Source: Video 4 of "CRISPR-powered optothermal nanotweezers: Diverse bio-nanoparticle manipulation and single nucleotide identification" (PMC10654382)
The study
The authors heat a thin gold film with a focused 785 nm laser, so that temperature-driven flows and forces in a polymer (PEG) solution act on nanoparticles and biomolecules near the hot spot. They combine this with CRISPR-Cas12a, an enzyme that cuts surrounding single-stranded DNA once its guide RNA matches a target DNA, to test for specific sequences.

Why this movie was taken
It follows one DNA@AuNS conjugate (gold nanospheres linked by single-stranded DNA, about 80 nm on average) in a DNA identification test, with the laser kept at a fixed position. There are no cells. It is a single dark-field view through a 100x objective with a colour camera: spots are scattered light, not fluorescence, and the laser light is filtered out. Printed labels point to the single conjugate and mark laser state. The other bright objects are not identified. Scale bar 2 µm; no clock is visible in the frames seen. The exact target DNA and laser power for this movie are not stated.

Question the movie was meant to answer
What happens to a single conjugate's position, brightness and appearance while the laser is on and after it is switched off?

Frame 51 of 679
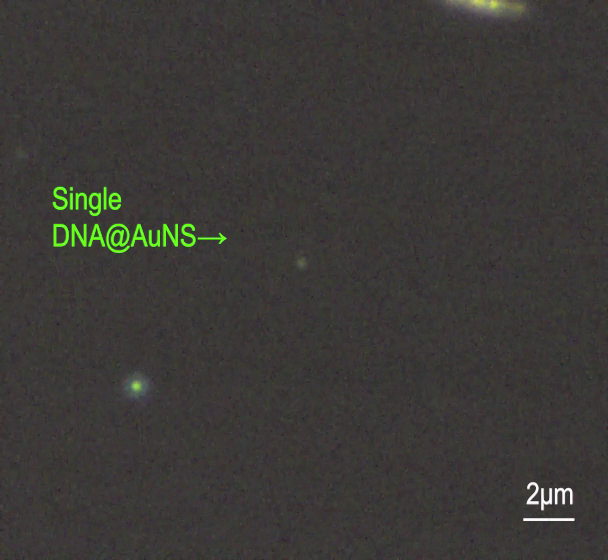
The sensor here is a single DNA@AuNS conjugate, a cluster of gold nanospheres held together by single-stranded DNA linkers that Cas12a can cut. Cas12a stays largely inactive until its guide RNA pairs with a matching target DNA. That pairing opens its nuclease site, which then cuts nearby single-stranded DNA indiscriminately, so the linkers become a readout of target recognition. Clustered gold scatters strongly and its spheres couple optically, so losing linkers should dim the conjugate or shift its scattered colour.

Heating the gold film should drive PEG away from the hot spot, and the resulting PEG gradient can push particles toward the heat, along with thermally driven flows. Warming and concentrating the reagents could also speed cleavage. The movie tests whether the conjugate is held there, and whether its scattering changes while heated and after the laser stops.

No laser label is shown yet, so this is probably the unheated baseline. The faint spot nearest the arrow, about 3 µm beyond its tip, is the likely conjugate, probably diffusing freely; one frame cannot show motion. At about 80 nm it is below the resolution limit, so its spot size says nothing about cluster structure. The brighter haloed spot and the elongated scatterer remain unidentified, and nothing yet reports cleavage.

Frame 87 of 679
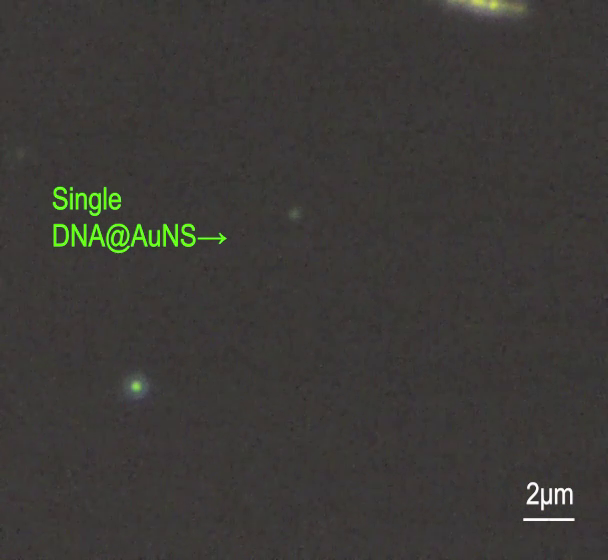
The conjugate is mobile in the PEG solution, moving about 2 µm overall from its earlier position toward the side of the elongated scatterer. It gets there irregularly, in steps of about 0.3 µm and up to 0.5 µm between closely spaced frames, with several short reversals and sideways wandering. The haloed spot and the elongated scatterer stay put, so stage drift is not the cause; those two are probably stuck to the surface.

Thermal collisions with solvent and polymer probably cause the irregular steps. The net drift hints at a weak background flow as well, which refines the earlier guess of purely free diffusion, although so short a random walk can also look directed. No laser-on label is shown and the particle has not settled at any point, so nothing suggests heating yet. These steps give an unheated baseline for judging later confinement.

Its scattering stays faint with only small fluctuations, as expected from slight changes in height through focus, so there is no sign of linker cleavage.

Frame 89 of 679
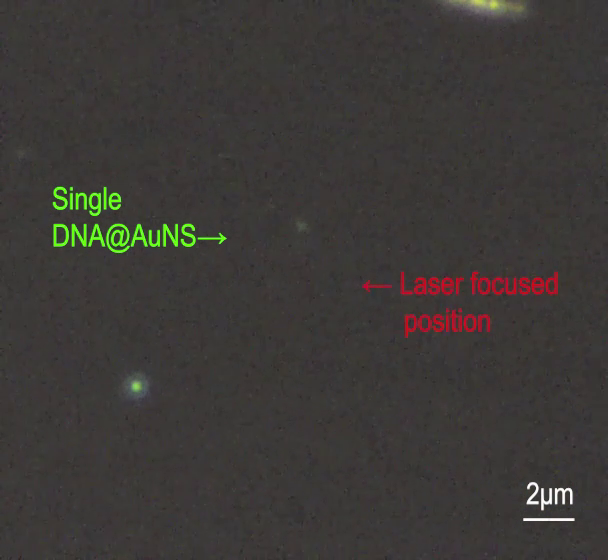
The conjugate is still diffusing in solution that shows no sign of being heated, although a label now marks where the 785 nm laser will act. The label does not say the beam is on, and no stray laser light is detectable near the marked place, so it probably announces the hot spot in advance. The conjugate is about 3.4 µm from that label's arrow tip and has stepped roughly 0.5 µm closer over these two frames, reversing its earlier drift toward the side of the elongated scatterer. The anchored objects have not moved, so this is real particle motion.

Once the film is heated, warmth should spread over these few micrometres within milliseconds, while PEG depletion should take longer to build. Depletion forces and inward convection could then both pull. One step no larger than earlier ones needs neither, and Brownian motion explains it.

The conjugate looks slightly fainter and more diffuse, probably from a small height change rather than linker cutting.

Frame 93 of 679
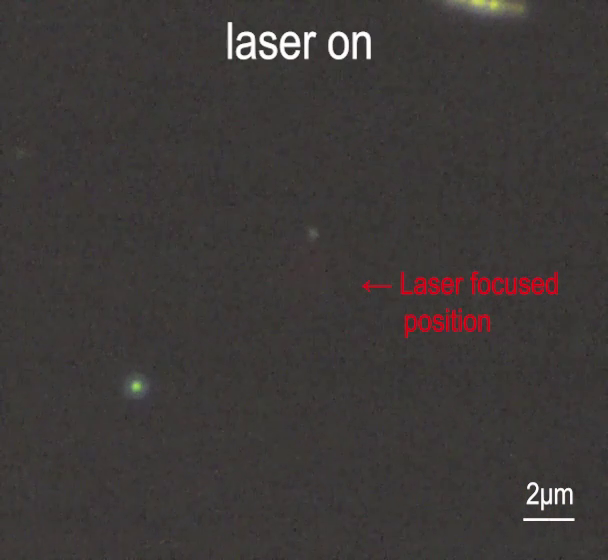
The gold film is now labelled as heated, and a faint diffuse glow, probably residual laser light, appears together with the label. The glow lies about 1.7 µm from the conjugate and about 2.3 µm beyond the laser marker's arrow tip, so the hot spot is probably there rather than at the tip itself. Before this no such glow was seen, which supports the beam starting at about the time of the label.

The conjugate closes from about 3.4 to 2.8 µm from the marker's tip while the anchored scatterers stay still, but about half of that precedes the glow. That part was therefore probably diffusion. The latest step, about 0.3 µm, could include the first inward thermal flow, with a PEG depletion gradient adding a push if it reaches that far. It is no larger than the unheated steps, so the conjugate is not yet captured and a pull is not shown.

Its scattering is slightly more compact and brighter, probably because it moved nearer focus. Linker cleavage is not indicated.

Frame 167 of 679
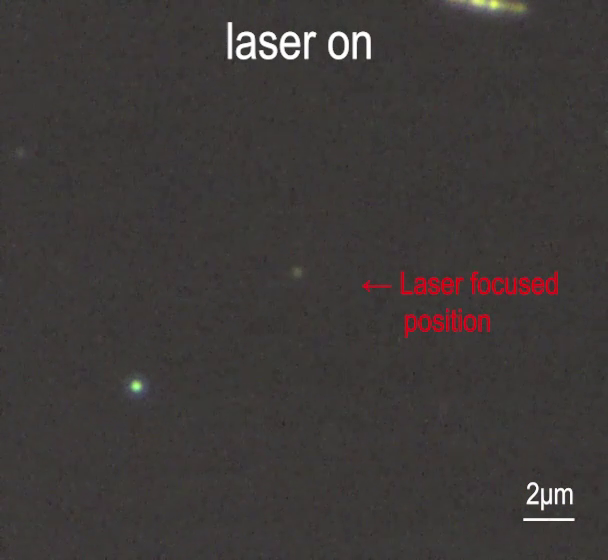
The heated spot captures the conjugate, loses it when the beam stops, and captures it again. After heating begins the conjugate covers its last 1.7 µm by about frame 100 and then stays within roughly 0.1 µm of the glow. The glow vanishes from about frame 109 to 119 despite the laser-on label, and over those frames the conjugate wanders out to about 0.8 µm. The glow returns at frame 121, and the conjugate is at once back within 0.1 µm of the centre, remaining within about 0.16 µm until frame 165. By frame 167 the glow has gone again and the conjugate is already about 0.3 µm out.

This coupling to the glow marks it as residual laser light and shows a restoring pull. Inward flow probably delivers the conjugate and PEG depletion pushes it back; the laser's optical force may contribute. It also excludes firm sticking to the film during this stretch.

The conjugate's hue shifts while the glow is present and reverts when it is gone, as expected if it scatters a little laser light. The anchored haloed spot sharpens and stays brighter from about frame 125 to 145, so focus has shifted. Neither change reports Cas12a cutting linkers.

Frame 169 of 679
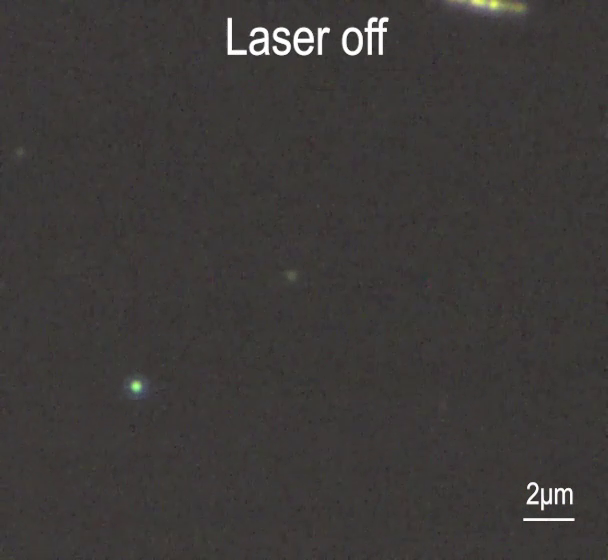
The trap is now labelled off and the conjugate is beginning to escape. The laser glow has disappeared, and over these two frames the conjugate moves from about 0.3 to 0.5 µm from the centre of the hot spot, while the anchored scatterers stay still. Under the beam it had kept within about 0.16 µm, so it is already outside the zone where the trap held it.

Without heating, the warm spot should cool within milliseconds and PEG should diffuse back over perhaps tens of milliseconds across a few micrometres, ending both the inward push and the flow. The step of about 0.3 µm matches the unheated ones, as expected for free diffusion. Continued wandering would confirm the release already suggested by the beam gap during the first heating.

The conjugate persists as one faint scatterer with no lasting change in brightness. That gives no evidence of Cas12a cutting the linkers, though partial cleavage could go unseen because small freed spheres may scatter too weakly to detect.

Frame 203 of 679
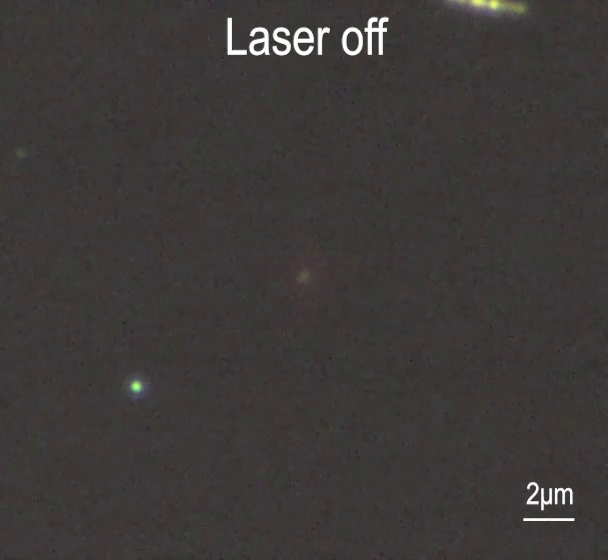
The conjugate is released and then recaptured. From frame 169 to 197, without laser glow, it wanders between about 0.2 and 0.95 µm from the hot spot, in steps of about 0.3 µm and up to 0.7 µm, much like those before heating. It does not travel far, because the steps largely cancel, but it is no longer confined to the roughly 0.16 µm zone it kept under the beam.

The glow returns at frame 199, although the label still reads off, and the conjugate moves from about 0.5 µm away to within 0.1 µm of the centre in those two frames. It stays there to frame 203. The beam has therefore probably come back before the label changes, restoring inward flow and PEG depletion. Repeated coupling of glow and confinement argues for a reversible trap and against adhesion to the gold film at this stage.

Released from the trap, the conjugate remains a single scatterer of its original brightness, occasionally elongated, probably by motion or frame blending. No second piece is seen beside it. The first heating has therefore not visibly taken it apart, although loss of very small spheres would escape detection.

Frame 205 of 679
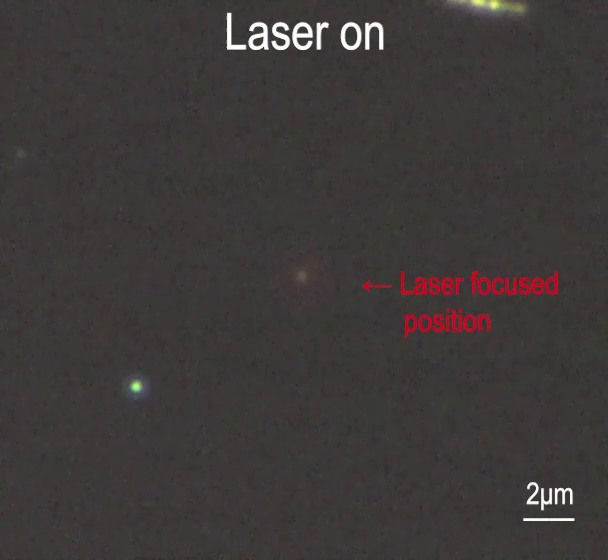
The gold film is now labelled as heated again, but the conjugate has already been recaptured, since the laser glow returned a few frames earlier. It sits about 2.4 µm beyond the laser marker's arrow tip, at the same place where it settled during the first heating, and shifts only about 0.1 µm in this interval. So small a step shows no new transport; it fits the tight confinement seen whenever the glow has been present.

The glow persists as the label changes, so the label lags the beam slightly here. Inward flow and PEG depletion are probably already established rather than just starting.

The conjugate remains one faint scatterer, rounder than before, probably from less motion during the exposure. Nothing indicates linker cleavage.

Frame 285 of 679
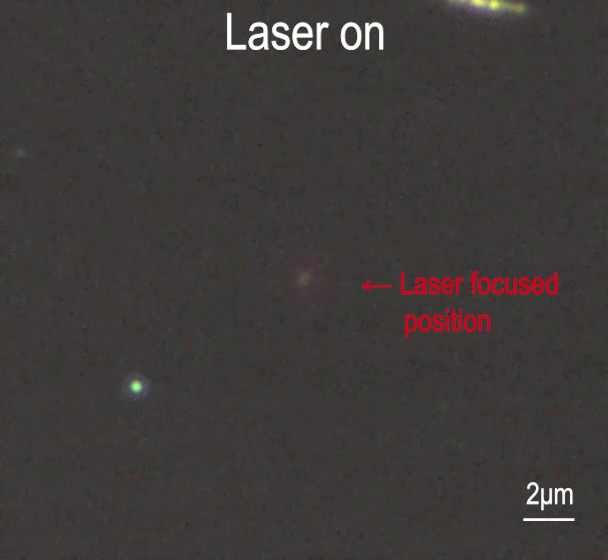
The heated spot now holds the conjugate firmly. Over about 80 frames it stays within roughly 0.2 µm of one place, about 2.3 µm beyond the marker's arrow tip, and its small shifts do not accumulate. With the beam off it took steps of up to 0.7 µm and wandered almost 1 µm from this place, whereas the illuminated parts of the first heating held it just as tightly as now. Confinement is thus reproducible.

PEG depletion probably pushes the conjugate back whenever a thermal kick displaces it, while inward flow resupplies the spot; the laser's optical gradient force may add a little. Adhesion to the gold film was ruled out by the earlier releases, but it could have developed since, and only renewed wandering after switch-off would exclude it for this stretch.

The faint glow persists throughout, as expected if it is residual laser light. The conjugate's scattering flickers slightly in shape and hue without a lasting trend, so linker cutting is not evident.

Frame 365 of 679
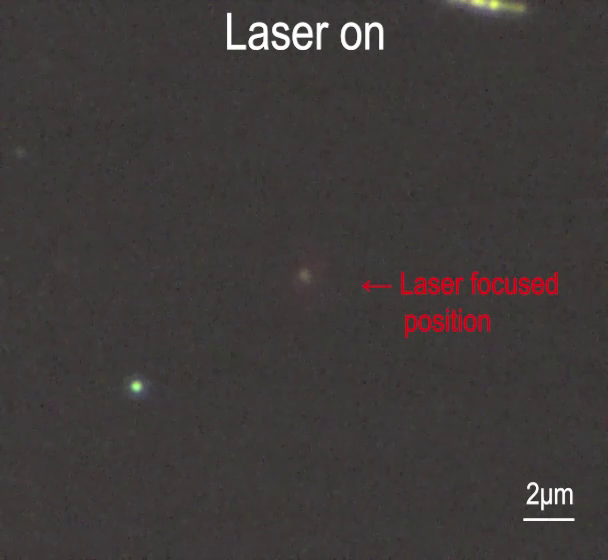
The trapped scatterer becomes lastingly brighter at about frame 353, the first change in its scattering that is not flicker or focus. Over a few frames its light rises by roughly 15 to 35 percent, most at the shorter wavelengths, and it stays raised to frame 365. The anchored haloed spot is unchanged, so the view has not refocused.

Several events could do this. A second, fainter particle may have been drawn into the same hot spot by inward flow and PEG depletion. No particle is seen approaching in the focal plane, although one arriving from above would be out of focus. Alternatively, Cas12a may have cut some linkers, so that loosened spheres couple less and scatter more independently, favouring shorter wavelengths. A lasting change in the conjugate's height is also possible. My first expectation, that losing linkers should dim the cluster, may therefore be too simple while the pieces are still held together.

The heated spot keeps its hold throughout: the scatterer stays within about 0.2 µm of the same place, shifting back and forth with no increase in range, as expected from thermal kicks countered by a restoring pull.

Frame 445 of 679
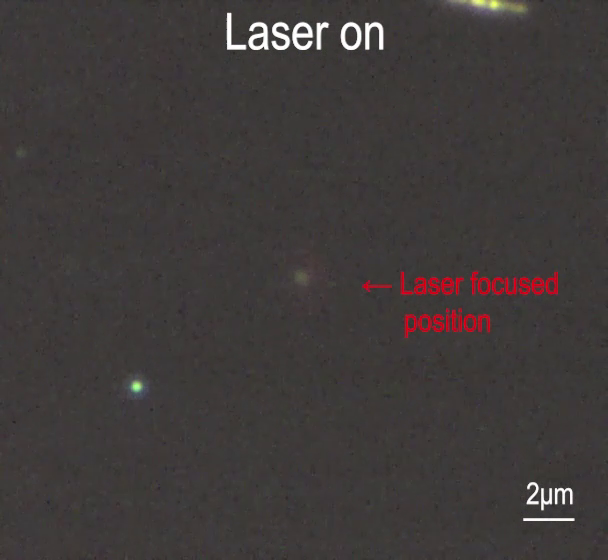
The heated spot still confines the conjugate, now about 240 frames into continuous heating, and the raised scattering that began near frame 353 persists. The conjugate shifts back and forth by 0.2 µm or less around the same place, so the balance between thermal kicks and the inward pull looks steady. Loose attachment to the film since the last release remains possible.

Lasting brightness makes a brief focus excursion an unlikely cause of the rise. It fits either an extra particle held in the same hot spot or a cluster whose spheres have come partly loose but cannot leave. Both would stay within one unresolved spot while heating continues, so the movie cannot yet choose between them.

At frame 445 the scattering is more spread and lower at its peak, but its total light falls little except at the shortest wavelengths, and neighbouring frames before it are not dim. A momentary height change or motion during the exposure is the likely cause. It does not report a further step of linker cutting.

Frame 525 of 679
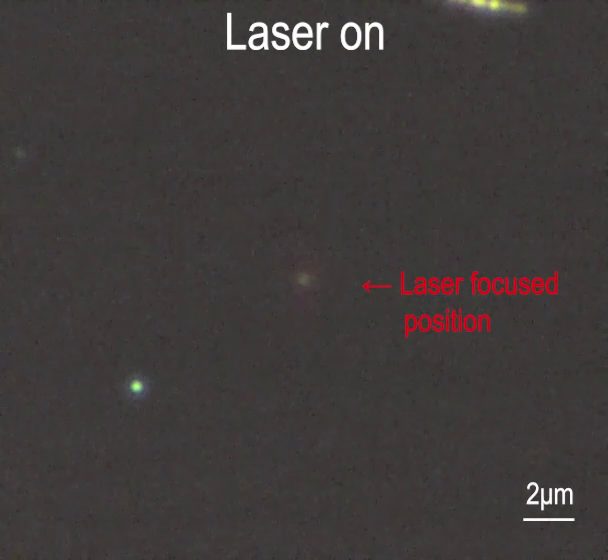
The heated spot still confines the conjugate after about 320 frames of continuous heating, and its scattering remains clearly above the level before frame 353. The blurred look at frame 445 has not persisted, which favours a brief change in height or motion. By frames 501 to 525 the light sags by roughly 5 to 10 percent from its highest level, but this is close to flicker and much smaller than the earlier rise. Whatever changed near frame 353 has therefore not been undone.

That permanence fits an additional particle kept in the trap, or linkers that were cut and left their spheres loose but held together. A steady total cannot distinguish them, and loss of a few very small spheres could still be hidden.

The conjugate shifts by up to about 0.2 µm without accumulating displacement. A similarly faint scatterer at the far edge of the view moves noticeably less, so position error is unlikely to explain all of the jitter. Thermal kicks countered by PEG depletion and inward flow still fit best, as in the earlier heated stretches.

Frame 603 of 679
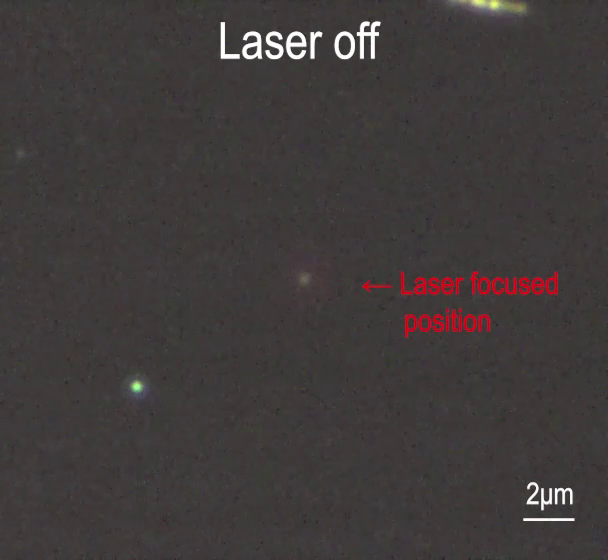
The conjugate stays confined to the last, with no release yet even though heating is now labelled off. Through the interval it shifts by 0.2 µm or less in changing directions, and at frame 603 it lies within about 0.1 µm of the trap centre. The off label appears only at about frame 597.

The glow that accompanied heating still surrounds the conjugate at full strength. In both earlier interruptions the glow vanished as the conjugate began to wander, so the beam is probably still acting and this label is early. PEG depletion and inward flow would then not have collapsed yet. When the glow goes, wandering would show that the conjugate is still free in solution; staying put would mean it has attached to the film during this long heating.

The scattering remains above its level before frame 353, with mild flicker and a slightly more compact look at the end. After about 400 frames of heating the pieces of a cut cluster, or an added particle, could still be hidden inside one spot. Release is therefore also the better test of linker cleavage.

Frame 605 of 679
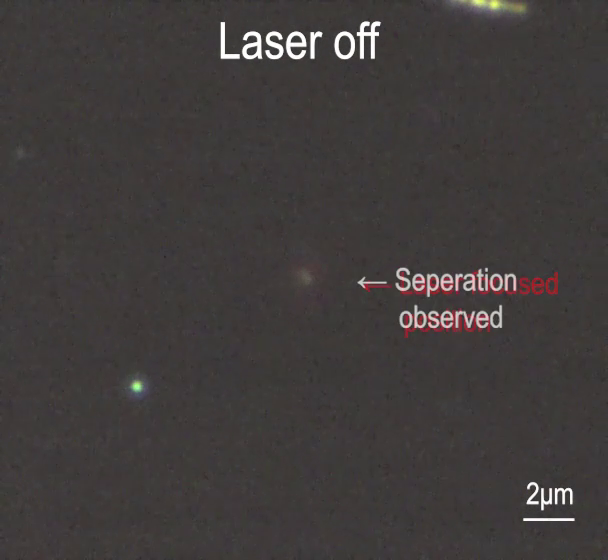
The trap is probably still holding the conjugate, even though the authors' label now says separation is observed. The laser glow persists and the conjugate remains in place within about 0.1 µm, so the label comes before any distinct pieces can be seen. It probably refers to gold spheres parting after Cas12a cut their linkers.

The spot is more diffuse, slightly elongated and lower at its peak in the latest frame. This alone does not show spheres drifting apart: the old and new labels overlap in the same frame, so two frames are being blended, which would smear a jittering particle, and the faint scatterer at the far edge also weakens.

Any spheres already cut loose, or any second particle captured during heating, would still be pressed together by inward flow and PEG depletion. A real separation should show once the glow disappears, as spots that move independently. The lasting brightening near frame 353 is so far the only change in scattering that could mark either event.

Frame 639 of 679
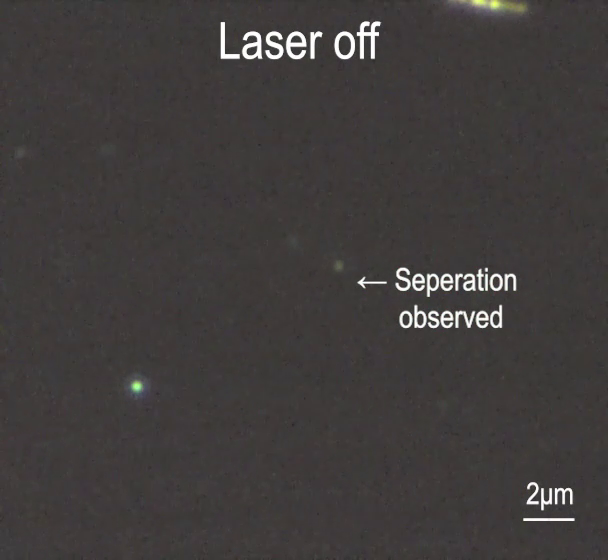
What the trap held now comes apart into two scatterers as the beam stops. The glow is gone by frame 611 and the spot elongates by frame 613. By frames 615 to 617 there are two spots about 0.8 to 1 µm apart, the second much fainter. It is lost from view around frame 633, probably out of focus, and is seen again by frame 639, about 2 µm from the brighter one. The brighter spot wanders about 1.4 µm from the hot spot while the anchored scatterers stay still, so it had not attached to the film.

The previous release, before frame 199, gave only one spot, so the second appeared during the long heating. Cas12a cutting linkers would explain this, with depletion and inward flow holding loose pieces together until now. However, the brighter spot is as bright and of the same hue as the original conjugate before heating. The faint one scatters relatively more at short wavelengths, like the light added near frame 353. That is what an extra particle captured at that time would leave. A split could also look so if the freed sphere was very small, or if lost coupling raised the total light. The movie shows separation but not its cause.

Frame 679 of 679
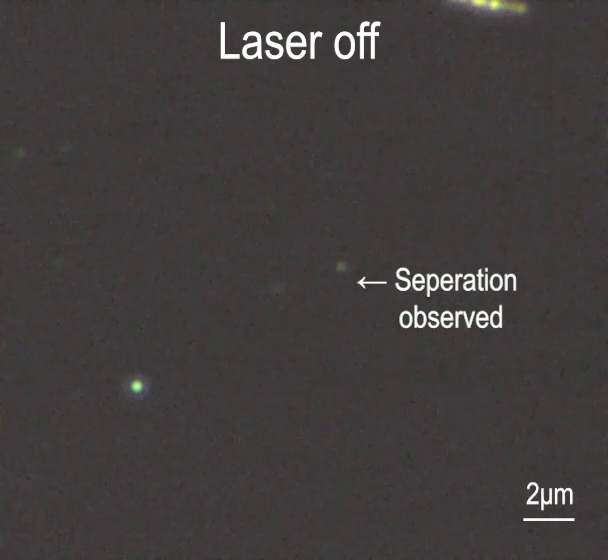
The two scatterers now move independently, so whatever joined them in one spot was the trap and not an intact tether. Their separation changes between about 1.4 and 2.7 µm without drawing them back together. The fainter one roams about 2 µm, typically 0.3 to 0.4 µm between closely spaced frames. The brighter one takes steps of about 0.25 µm, strays up to about 0.7 µm and ends nearly where it was, while the anchored scatterers stay still.

A smaller particle should scatter less and diffuse faster, so the faint one may be one or a few gold spheres. Its repeated fading, including at frame 659, probably reflects excursions out of focus. The brighter one moves about as fast as the original conjugate did before heating and is as bright, so it has not measurably shrunk.

Two readings remain. Cas12a may have cut a small piece free, or a second particle may have been trapped alongside an intact conjugate. The unchanged remnant makes the second at least as likely. Another faint scatterer moves near the far edge of the view, so unrelated particles are present. A control without matching target DNA would be needed to attribute the separation to Cas12a.

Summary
The sensor is a cluster of gold nanospheres joined by single-stranded DNA. Once its guide RNA pairs with target DNA, Cas12a cuts such linkers; heated gold should gather particles through PEG depletion and inward flow.

Before heating, the conjugate wandered about 2 µm (frames 51–87). A faint glow, probably residual laser light, reports the beam better than the labels. With the glow (93–107, 121–165, 199–609) the conjugate was drawn in and held within about 0.2 µm. Without it (109–119, 167–197) it wandered up to 0.8 and 0.95 µm as a single spot, and was recaptured when the glow returned.

At about frame 353 the trapped spot became lastingly brighter, with no change in the anchored reference. When the glow vanished by frame 611, two unequal spots appeared by 615–617 and moved independently, 2.7 µm apart at frame 679. Neither the cut nor the target was visible.

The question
Position is answered clearly. The beam confines the conjugate reversibly, and all three switch-offs release it. Labels depart from the beam: there is an unlabelled gap at 109–119, and the final off label at 597 comes before the glow ends.

Brightness rose by roughly 15 to 35 percent near frame 353, most at short wavelengths, and stayed up until release. Dimming at frame 445 was momentary blur. The hue shift under heating is mainly scattered laser light.

Appearance changed only at the last release: one spot elongated at 613 and became two. The brighter one matches the original conjugate in brightness, hue and mobility. Separation is visible, but its attribution to Cas12a is unproven, because an extra particle trapped near frame 353 would leave the same result.

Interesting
First, the brightening may date the key event. In the paper's mobile-mode movie (Supplementary Video 3), the trapped spot also brightens without a visible arrival, is labelled as increased scattering, and separates when the laser stops. Linker cutting that decouples spheres, or capture of a second particle, could produce both. Confidence that the event is real is high; its cause is open. Non-matching-target and no-Cas12a controls, with spectra across the step, would test it.

Second, the earlier releases act as an internal control. The conjugate was one spot after the first heating and two after the second, so the second scatterer was freed or captured in between. The trap hides which, and release, not enzyme speed, may set the readout time. Confidence is moderate. Brief beam interruptions every few tens of frames would show when two spots first appear.

Third, the products are unequal, yet the brighter one has not measurably dimmed. Cas12a may have freed only a very small piece, or none. Confidence is low, since focus affects brightness. Three-dimensional tracking and electron microscopy of products would help.

